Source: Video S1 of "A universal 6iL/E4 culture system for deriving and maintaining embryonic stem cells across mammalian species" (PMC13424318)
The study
The authors develop a defined, serum-free mixture of inhibitors and growth factors (6iL, in a basal medium called E4) and test whether it supports embryonic stem cells from mouse, rat, rabbit and cattle, and human pluripotent cells. For rabbit cells they add TDI-011536 (TDI), a LATS1/2 inhibitor.

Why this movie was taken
It is part of the test of what rabbit embryonic stem cells grown in 6iL/TDI can become. In the general method, cells are made into embryoid bodies (aggregates) for 2-4 days, then plated on gelatin; serum-containing medium is used for cardiomyocyte differentiation, N2B27 for neural. The text cites this video for the mesoderm part of the test; the serum protocol is therefore likely but not stated for this film. Single greyscale transmitted-light view, with no fluorescent marker evident. Line, passage, day of differentiation, frame interval and scale are not given; no clock or scale bar is visible in the first and last frames.

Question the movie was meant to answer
Do the differentiated cells show any behaviour that would indicate a mesodermal cell type, and if so where in the field and with what timing?

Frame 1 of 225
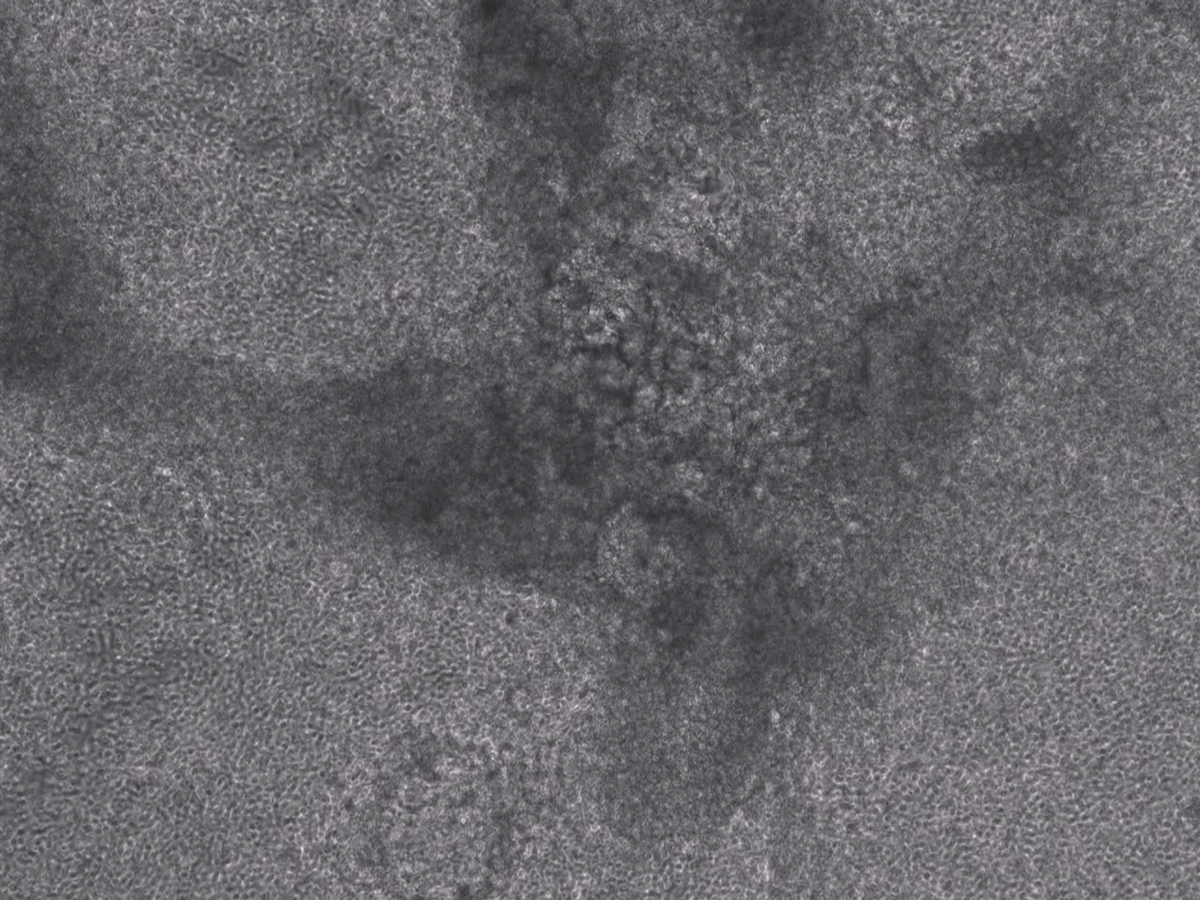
The rabbit embryonic stem cells have grown into a confluent, layered culture, probably the outgrowth of plated embryoid bodies, and the experiment makes it likely that most have left pluripotency, although this unlabelled view shows architecture rather than identity. Inside such aggregates, cells exchange signals such as Wnt, BMP and Nodal that can push some of them into mesoderm, and serum (likely here, though not stated) tends to favour that path. In mouse and human cultures, part of this mesoderm becomes cardiomyocytes, which assemble sarcomeres, fire spontaneously through calcium cycling and pacemaker currents, and pass the impulse through gap junctions, so that a whole patch shortens together.

In this frame a thin, closely packed cell sheet surrounds a thick, irregular mass whose arms run out into it like struts, one of them reaching a second dense patch at the edge of the field. Without a label, the darkness reports tissue depth and light scattering, not cell identity; the coarse, granular centre is probably piled-up cells, perhaps with some dead ones among them.

A still cannot show whether any of this tissue is contractile. The test is whether some region shortens and relaxes repeatedly, with neighbours pulled passively along. The dense mass and its arms are the likeliest place, but that is a guess from other embryoid body cultures.

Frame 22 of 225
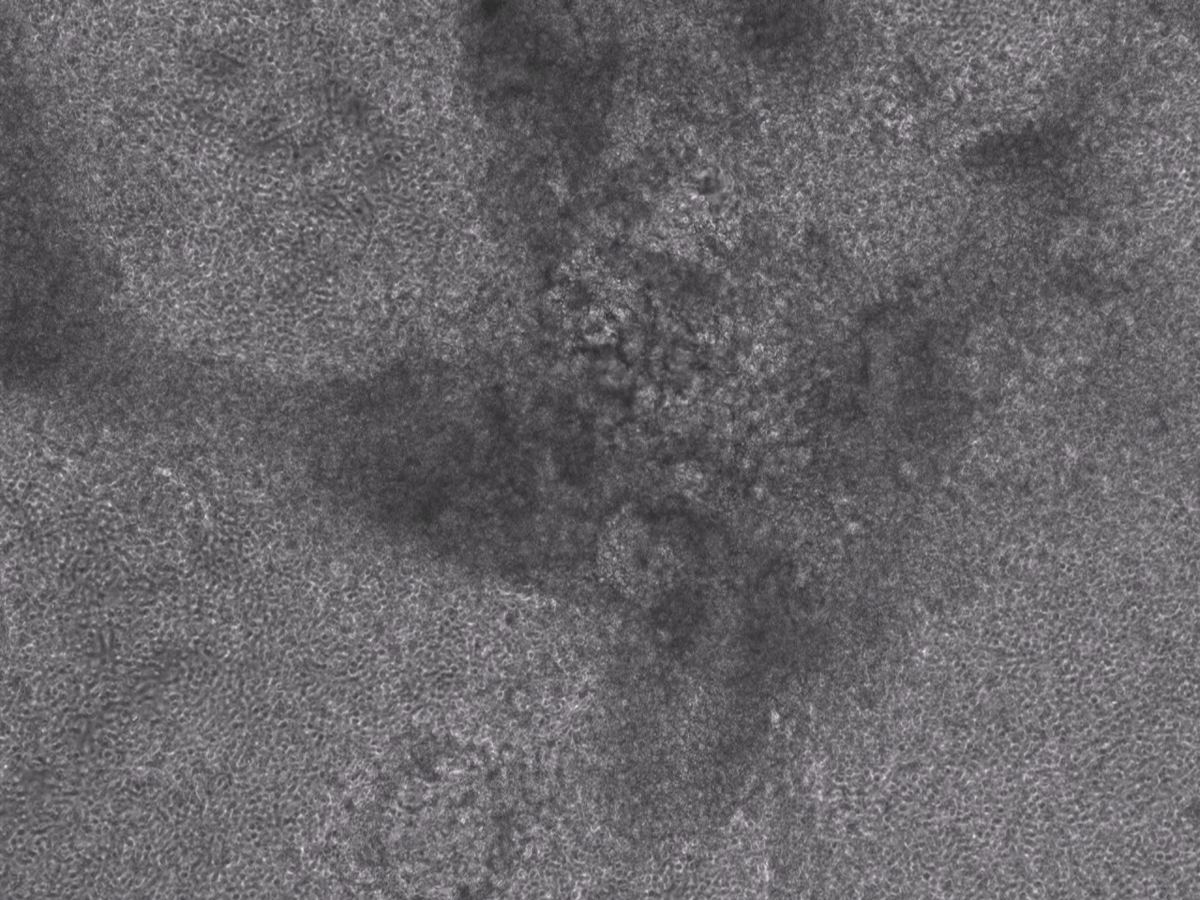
A patch of cells in the coarse centre of the mass contracts and relaxes once, and by the end of this interval a second contraction is starting. The tissue is pulled in within two or three frames, peaks around frames 7 to 9, and eases back more slowly, resting again by about frame 13. In cardiomyocytes a fast rise and slower return are expected, because calcium floods out of its stores at once but has to be pumped back before the sarcomeres let go.

The movement is very small: the cells shift by less than a thousandth of the field's width, and the contracting patch spans only about a sixth of it. The strut, the second dense patch and the surrounding sheet do not move with it. My guess was therefore right about the mass but not about its arms. A single twitch followed by another shows working contractile machinery, which points to a muscle-like, probably mesodermal cell type. Whether it is a heartbeat-like rhythm depends on how regularly it repeats.

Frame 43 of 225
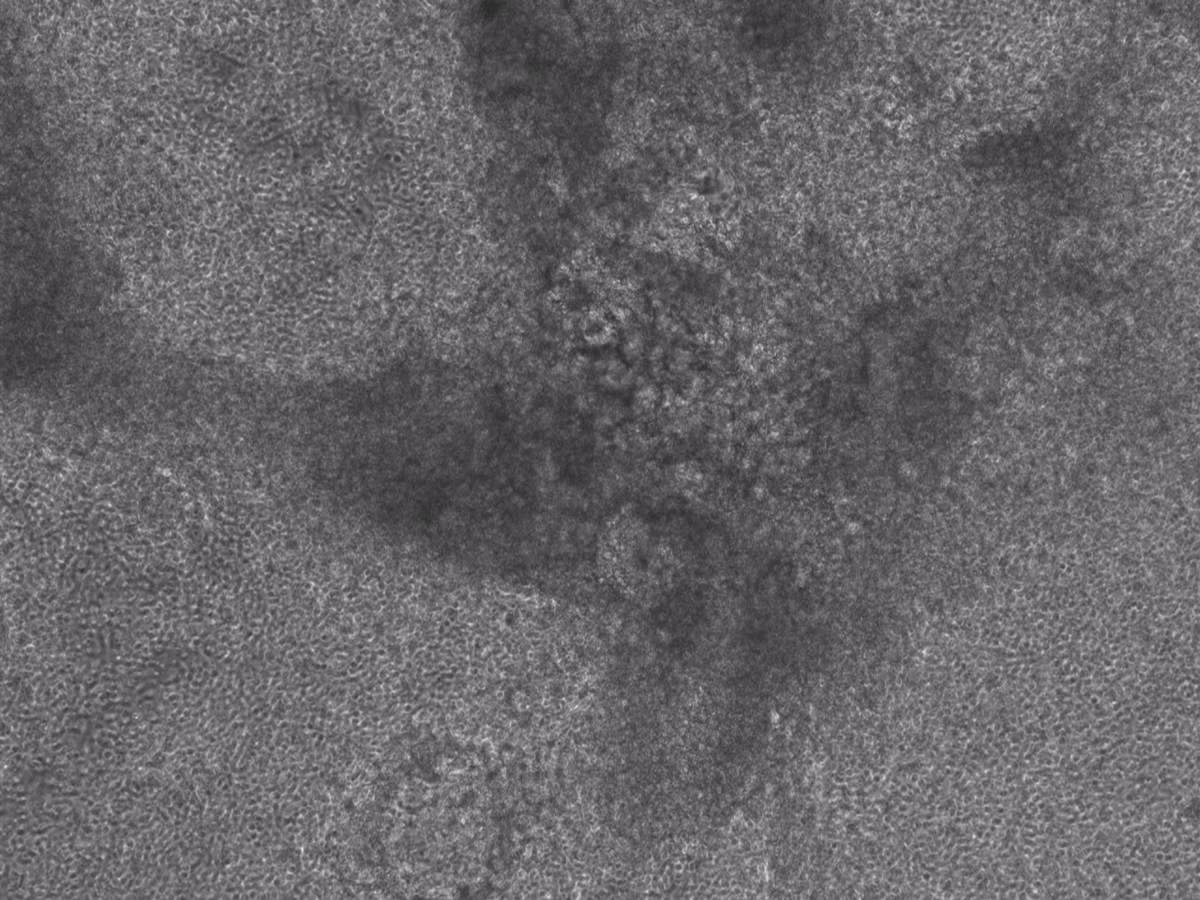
The patch in the coarse centre contracts twice more, peaking around frames 23 to 24 and again around 41 to 42, and it is still relaxing at frame 43. With the first contraction, that makes three at spacings of roughly 16 and 18 frames, so this is a rhythm rather than an isolated twitch. Spontaneous, evenly spaced contraction is what cardiomyocytes do when a pacemaker current slowly brings the membrane back to threshold after each beat.

The two halves of the patch do not move at quite the same moment. The half nearer the small rounded structure starts first each time, and the other follows one to two frames later. An impulse that begins among the leading cells and crosses through gap junctions would give this order; so would a stiffer or differently loaded far half that responds late to the same impulse. The strut and the cell borders in the sheet beneath it keep their places, so the pull does not reach them measurably.

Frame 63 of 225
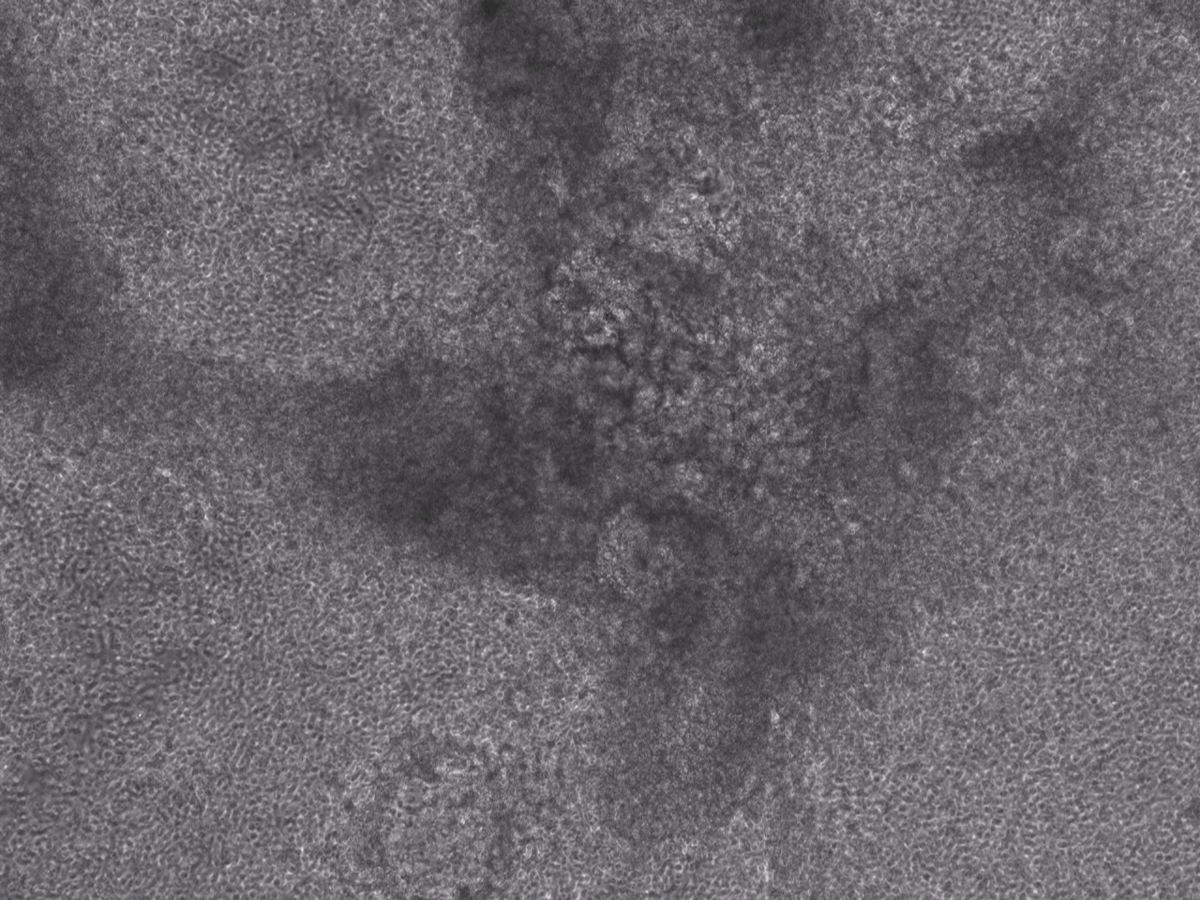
The patch beats once more, peaking around frames 58 to 59, on schedule after the previous beats, and it has relaxed again by frame 63. The half nearer the small rounded structure is again slightly ahead.

The force stays local. The dark flank beside the patch, from which the strut leaves, is dragged along at less than half the patch's amplitude, and the movement fades before it reaches the strut. The strut, the dense patch at its far end and the bright cell borders below it show no pull and release with the beat, to within about a tenth of the patch's own movement. Thick tissue attached to the dish probably absorbs a pull this small. A beating island in otherwise still tissue is the usual result in other embryoid body cultures, where only some cells take the cardiac path. The still sheet may contain other mesodermal cells, or none; its stillness does not say.

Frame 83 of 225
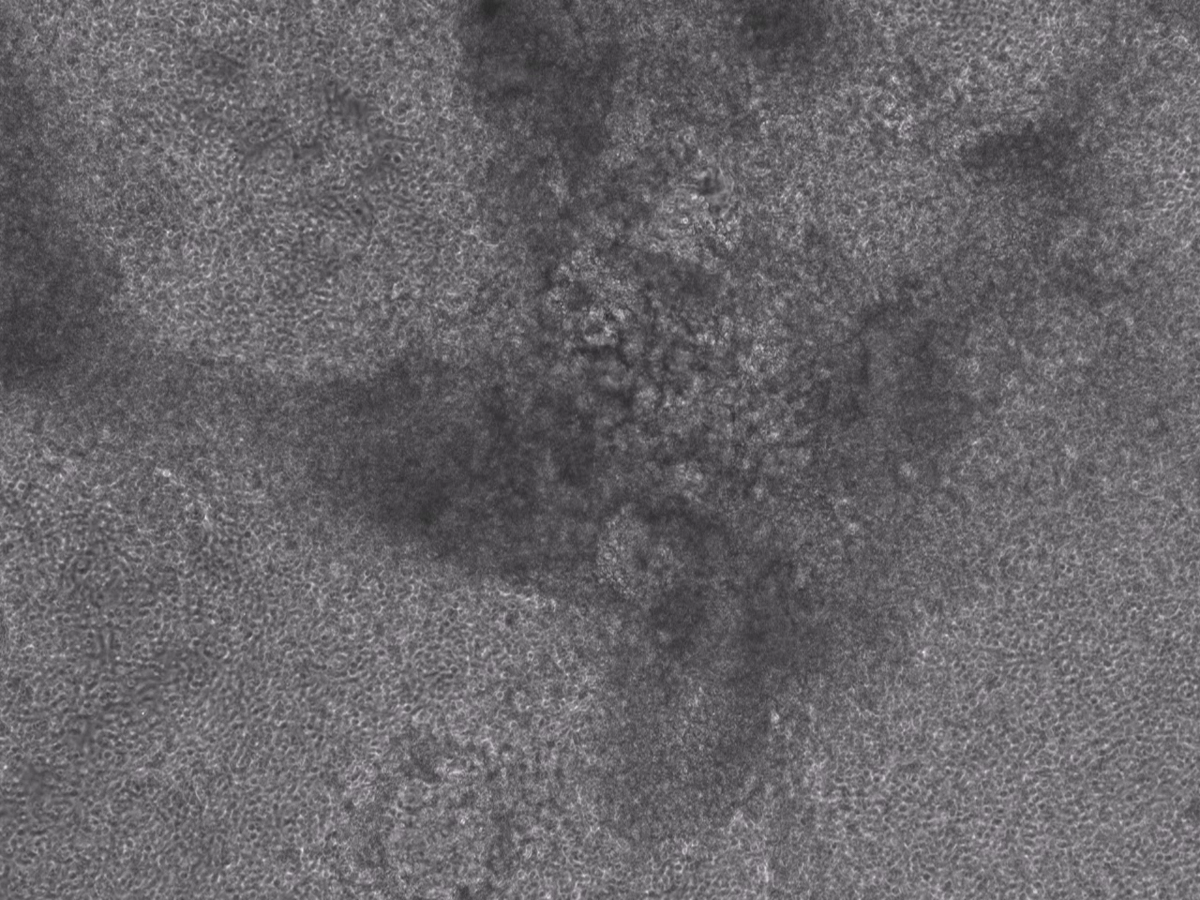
The patch in the coarse centre beats again, peaking around frames 75 to 76, about 17 frames after the last. Each contraction so far has reached nearly the same size, which is how coupled muscle behaves when one impulse excites all of its cells every time, rather than a varying number of cells firing on their own.

This favours cardiomyocytes over other contractile cells, but does not prove it. Skeletal myotubes grown from human embryonic stem cells also contract spontaneously (PMC4672046), and smooth muscle can contract rhythmically, though usually much more slowly. The compact shape of the patch, the even spacing and the stable order in which its halves move fit a small cardiac syncytium best; troponin staining would settle it. A few smudges in the sheet above the strut look slightly crisper, but the cells there do not move with the beat.

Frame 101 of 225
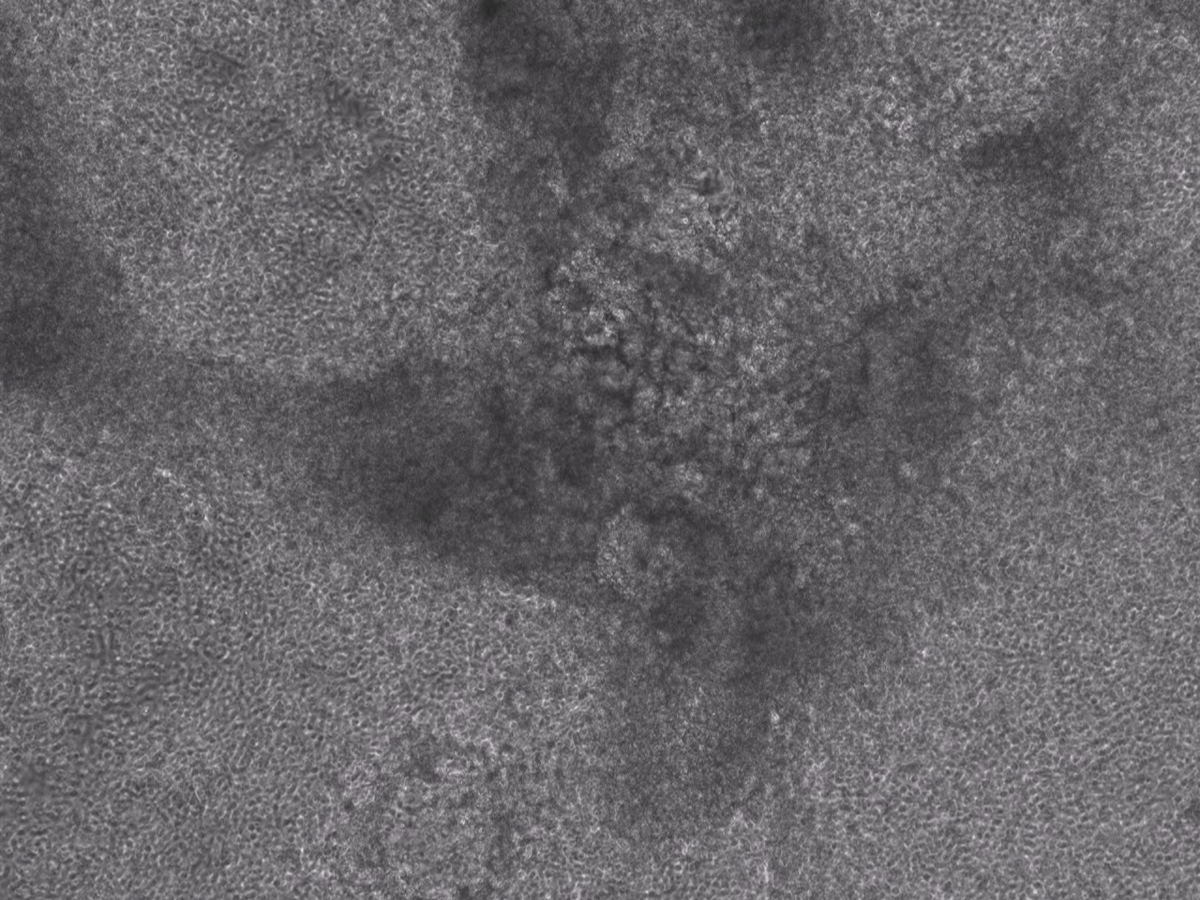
The patch beats once in this interval, peaking around frame 94, 18 frames or so after the previous beat, and rests again by the end of it. Between beats the cells come back to the same place, so this is full contraction and relaxation, not slow remodelling of the tissue.

The direction of the pull differs across the patch. In the half nearer the small rounded structure, cells are drawn toward the dark flank from which the strut leaves, and cells just beyond that half are drawn inward after them. The flank itself slides partly along its own length, so it is being towed. This pattern suggests that a layer of contractile cells pulls on the piled-up tissue over or beside it, and the coarse, bright cells seen moving may be passengers. This view cannot separate the two. The strut and the sheet around it again show no response.

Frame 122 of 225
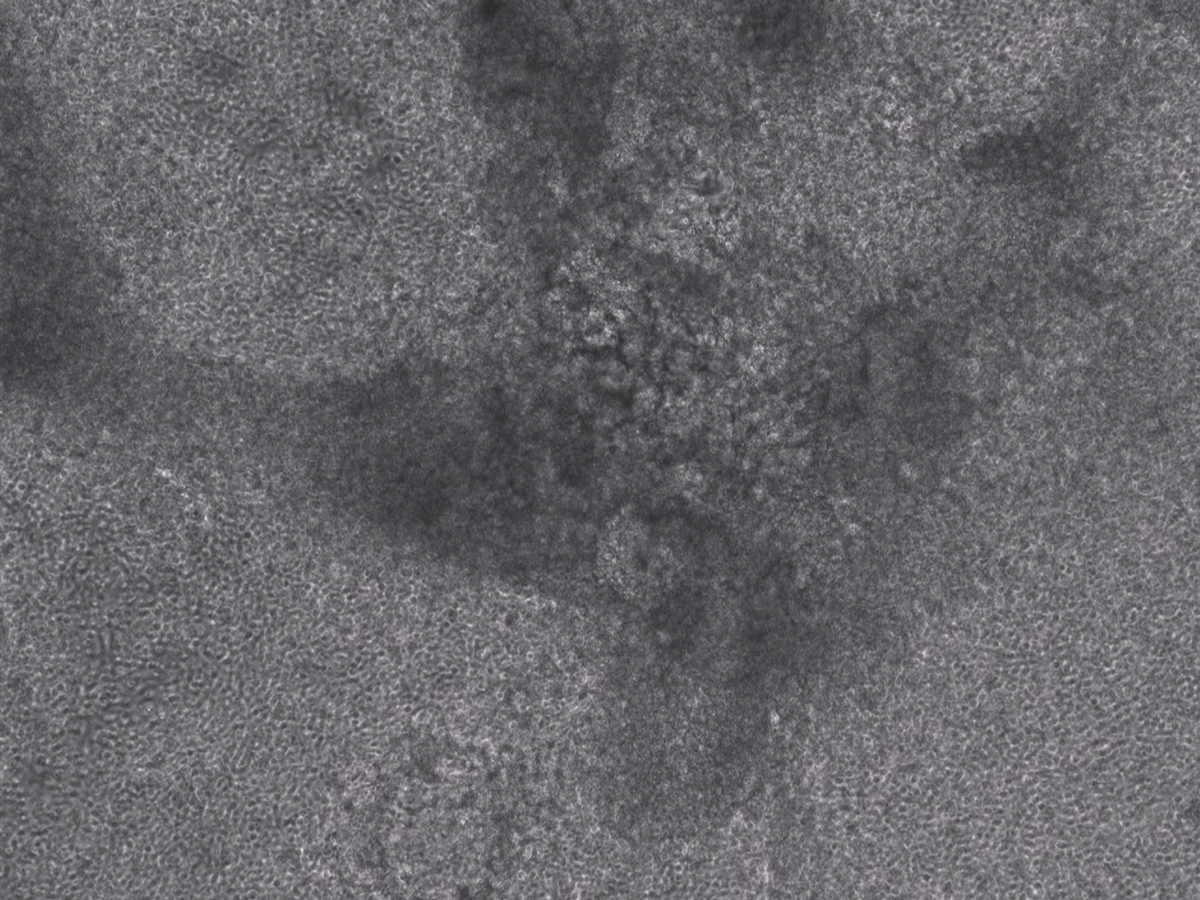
The patch beats again, peaking around frames 110 to 111, about 17 frames after the last, so the rhythm continues unchanged past the middle of the movie. The dense tissue elsewhere, the strut and the cell borders below it remain still.

The frame interval is not given, so the rate can only be guessed: at 15 to 30 frames per second this spacing would mean roughly 50 to 100 beats a minute. In a video study of single human stem cell-derived cardiomyocytes, contraction took about 0.16 to 0.45 s and relaxation about 0.2 to 0.6 s (PMC3984432). Here the rise takes two to three frames and most of the relaxation about five, which would match those times at the slower end of that range, or mean faster cells if the film runs at 30. A patch in a thick mass, from another species, need not share the timing of single human cells. What stands without any clock is that each contraction is brief compared with the rest between beats.

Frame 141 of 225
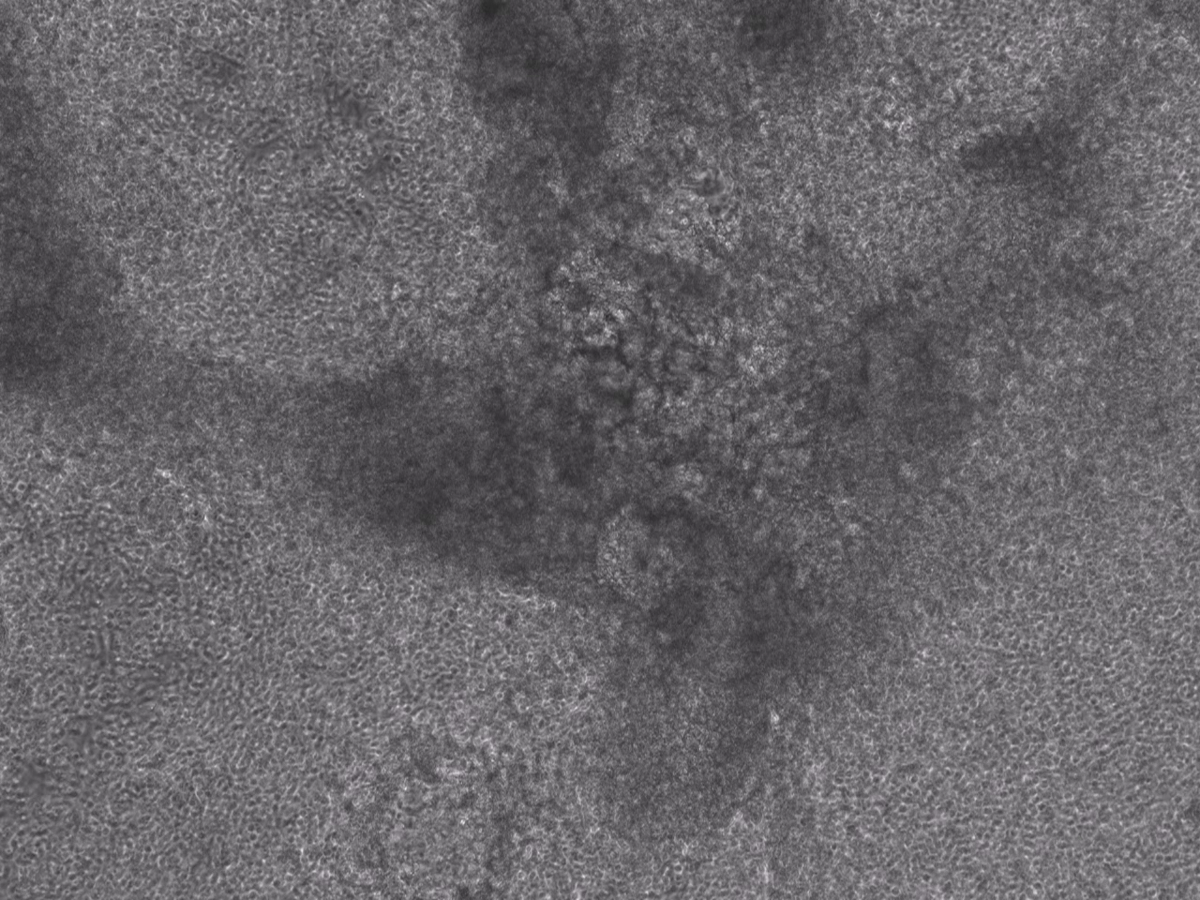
The patch in the coarse centre beats again, peaking around frames 127 to 129, on the same spacing as before. The half nearer the small rounded structure leads by nearly two frames, then both relax and rest.

The changing texture of the sheet is a separate matter. Bright specks there glide steadily in one shared direction across cell borders that stay where they are, and they neither pause nor speed up with the beat. Since the beats suggest that the film covers only seconds, this is far too fast for crawling cells; it is probably flow in the medium or drifting material out of focus. The slightly changing sharpness of the smudges above the strut may have the same cause. The sheet is therefore not contracting, and the only contractile tissue I can find in this field is the patch in the mass, with the flank it tows.

